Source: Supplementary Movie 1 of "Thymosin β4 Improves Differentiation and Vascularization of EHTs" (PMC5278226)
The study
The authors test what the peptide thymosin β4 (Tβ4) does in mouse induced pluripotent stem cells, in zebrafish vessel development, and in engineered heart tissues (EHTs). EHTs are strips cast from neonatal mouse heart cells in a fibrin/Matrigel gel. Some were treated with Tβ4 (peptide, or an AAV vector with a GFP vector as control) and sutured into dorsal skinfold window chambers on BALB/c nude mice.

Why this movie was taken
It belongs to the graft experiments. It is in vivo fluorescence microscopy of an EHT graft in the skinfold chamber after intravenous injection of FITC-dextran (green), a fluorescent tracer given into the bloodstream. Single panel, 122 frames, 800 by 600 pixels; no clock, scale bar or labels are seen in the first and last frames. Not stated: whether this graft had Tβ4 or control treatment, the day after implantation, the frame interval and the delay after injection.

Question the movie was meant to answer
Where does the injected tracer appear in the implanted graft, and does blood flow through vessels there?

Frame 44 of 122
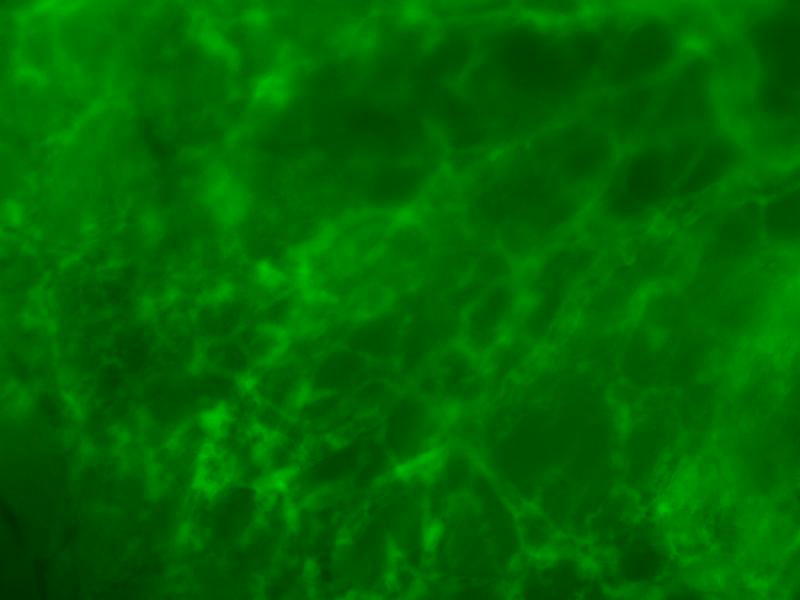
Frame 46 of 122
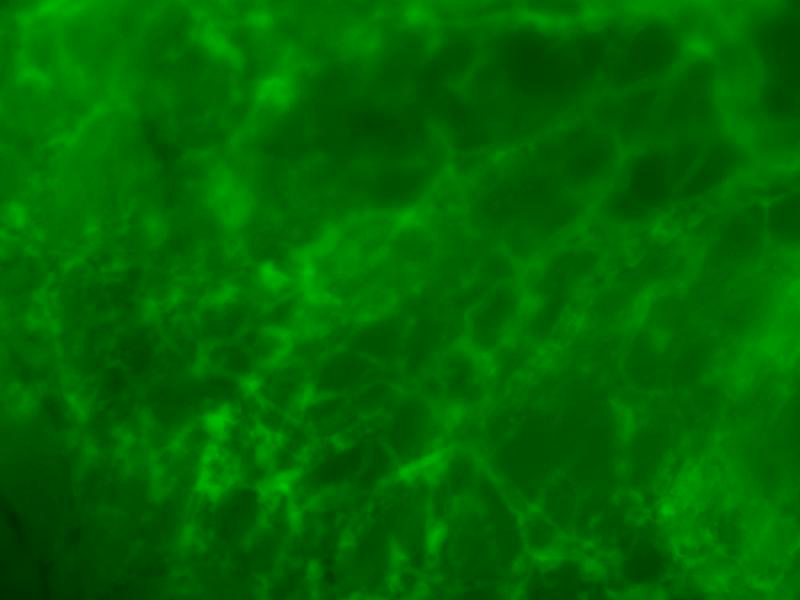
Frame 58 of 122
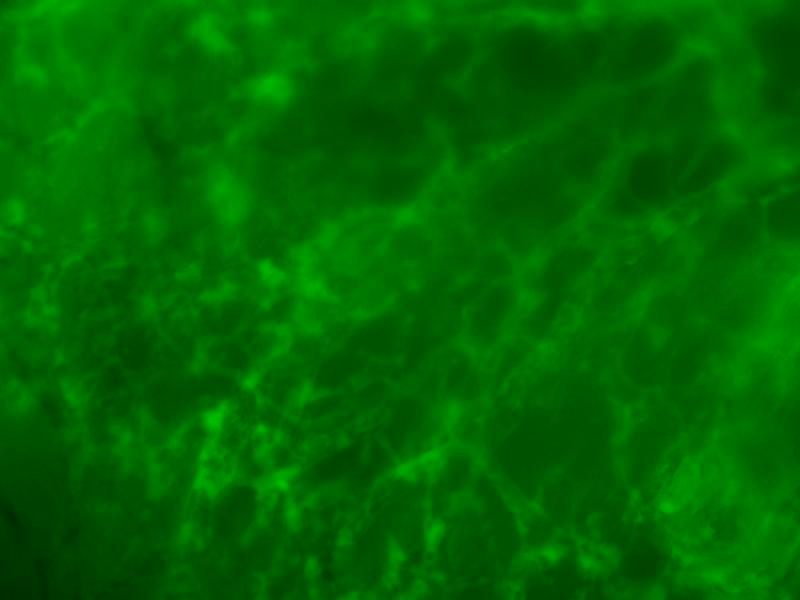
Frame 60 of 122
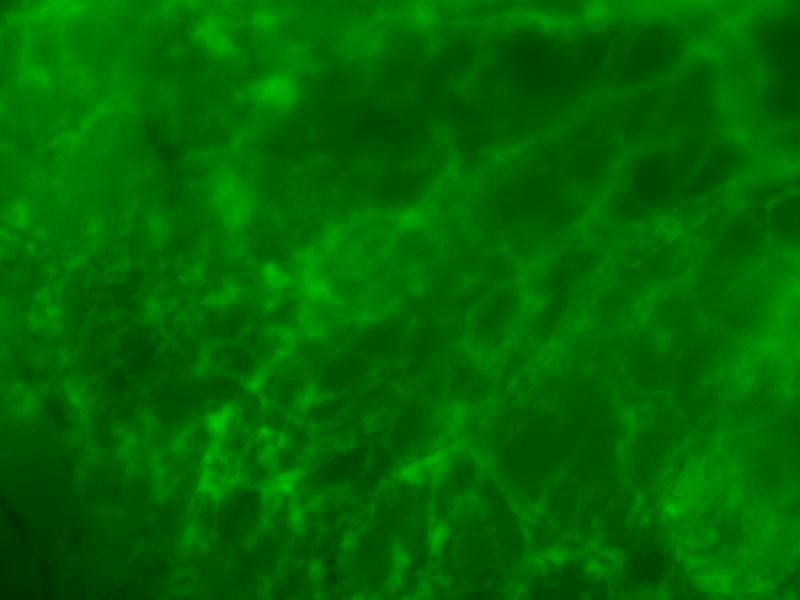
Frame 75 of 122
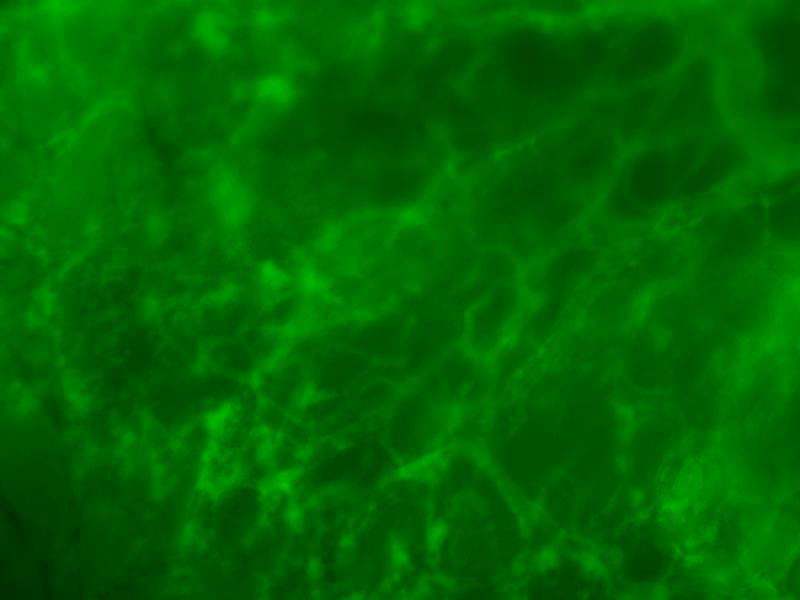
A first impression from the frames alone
A tracer-rich patch slowly changes shape, from a bar beside an oval ring to a star and then a broad column, while nearby vessels keep their layout. Seen: at frames 1-39 the patch is a short upright bar beside an oval ring with a thin strand on its far side. At about 44-58 the bar gains a foot and thickens. At 63-80 it is star-shaped, with the oval ring less distinct. At 101-111 it is a wide, continuous column reaching toward the lower-left mesh, and by 115-122 it is partly fragmented again. This is far slower than the plasma plugs and qualifies the notes' statements that patches keep their outlines and that no tracer spreads. Inference: tracer could be seeping from a leaky new vessel into a matrix gap, creeping along a lymphatic or a slow wide sinusoid, or being carried by cells that move. A slow tilt that brings another layer into focus is the main rival, since the tissue slides at about 77-111. However, the change begins before the slide and is only partly undone when the tissue returns.

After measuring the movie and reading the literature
Tracer pattern creeps within one graft patch
In one heart-tissue graft under a skin window, a bright tracer patch keeps its measured edges and mean brightness while dark and bright bands shift through it by about half to one pixel per frame, which fits very slow flow in wide vessels better than leakage, although slow tilt is not ruled out.

After injection of a fluorescent tracer, one bright patch left of centre in this heart-tissue graft slowly changes its internal pattern. The first reader was right about that. With frames aligned to neighbouring landmarks, the patch's similarity to frame 35 falls to 0.73 by frame 122, while a neighbouring blob stays at 0.95-0.99; only 0.3% of equal-sized blocks change more. The change is under way before frame 32, where the reader started it.

Two tests that would settle the cause cannot be run: there is no vessel or red-cell label and no depth stack. The movie also has no clock and no companion.

Seeping tracer is a poor fit. Mean brightness falls slightly (119.5 to 116.8), and three measured edge positions show no outward trend. The lower column does brighten, but the ring area fades as it does so.

Kymographs, which plot brightness along a line against time, show oblique bands moving at roughly 0.5-0.8 pixel per frame, in opposite directions on neighbouring lines. Five of six traced bands are near-straight. I chose their ends by eye, which inflates straightness, so the same tracing was run on 150 control lines: 0-2 of 150 match each of the five in both contrast and straightness. The bands do not fill the patch: only 23 of 96 unselected lines exceed the controls' 95th percentile, and optical flow did not separate the patch from a control.

The strongest rival is slow tilt bringing another layer into view. The patch changes as much while the tissue is still as while it moves (0.058 v 0.056 per ten frames), and a large focus sweep left the pattern mostly intact on return. However, the sweep may have covered one side of focus only, tilt without sideways movement is possible, and the similar-looking upper-left site does change more during movement.

My reading, at about 0.65, is very slow flow of bright plasma and dark material through wide irregular vessels. That was among the reader's options. The movement is seen; the vessel, the blood and the true speed are inferred. Rapid flicker outlines a separate branching network outside the patch, presumably faster vessels.

The paper says only that tracer shows the vessels are perfused; Figure 4 has no fluorescence. Very slow flow in widened vessels of young grafts is already described for lung tissue in this type of chamber (PMC6435642). This is one new example of a known behaviour, in one graft of unknown treatment. It is a modest caution that a tracer-filled space need not be a briskly flowing one.

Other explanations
Slow tilt or focus change as main cause (about 0.22). For: wide-field imaging mixes depths; local sharpness changes at some sites; the upper-left site changes 2.2 times more in moving windows. Single-frame steps in the patch follow movement (r = 0.72), but the unchanging mesh gives 0.71 and blob UL 0.51, so this is largely not specific. Against: the patch's 10-frame change does not depend on movement; frames 35 v 61 differ (patch 0.82; blob UL and mesh 0.98-0.99, bright low area 0.95); defocus over 15-17 leaves the patch at 0.98 and 15 v 31, across the out-and-back sweep, at 0.94; no sweep frame resembles frame 115 better than sharp frames. The sweep may cover only one side of focus, and tilt without sideways movement is not excluded. The blur simulation did not discriminate.

Leakage into a matrix gap (about 0.03). For: the foot/column does brighten. Against: whole-patch signal falls and measured edges hold.

Lymph flow (about 0.04) and moving dark or tracer-laden cells (about 0.06): not tested; no marker distinguishes them. Neither is excluded by band movement.

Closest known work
PMC6435642 (opened): lung grafts in mouse skinfold chambers have, at day 3, sinusoidally widened marginal vessels with very slow blood flow (0.11 mm/s v 1.32 at day 14), oedema and haemorrhage; some recruited vessels reverse flow. Same: graft, chamber, intravital fluorescence, wide slow vessels. Differs: lung and endometrium rather than engineered heart tissue. What is left as new is one example, in engineered heart tissue, of a tracer pattern regrouping inside a patch of fixed measured edges.
PMC2033835 (not opened, abstract): red-cell flux in tumours changes at least 2-fold over an hour in over half of microregions; laser Doppler, no images.
PMC6362250 (not opened, abstract): engineered microvessel grafts on rat hearts with optical microangiography; perfusion, no creeping bands mentioned in the abstract.

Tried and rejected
Optical flow gave weak vectors (patch median 0.08-0.16 px/frame, like blob UL at 0.08-0.18), so it did not separate patch from control. A shear-velocity score on single kymographs ran towards the edge of its range and gave similar values on controls; amplitude tests on control lines replaced it. Simple minimum-tracking locked onto static dark edges in two of three lines. Step-to-motion correlation was dropped as evidence for tilt because a static mesh shows it equally. Blurring early frames raised raw correlation without discriminating. Frame-shuffling is a weak null: any smooth change, tilt included, would beat it. Bleaching or lamp change: whole-frame mean 102.7 to 102.1; clipping: green maximum 194; no exact repeated frames, minimum consecutive difference about 1.0 grey level.

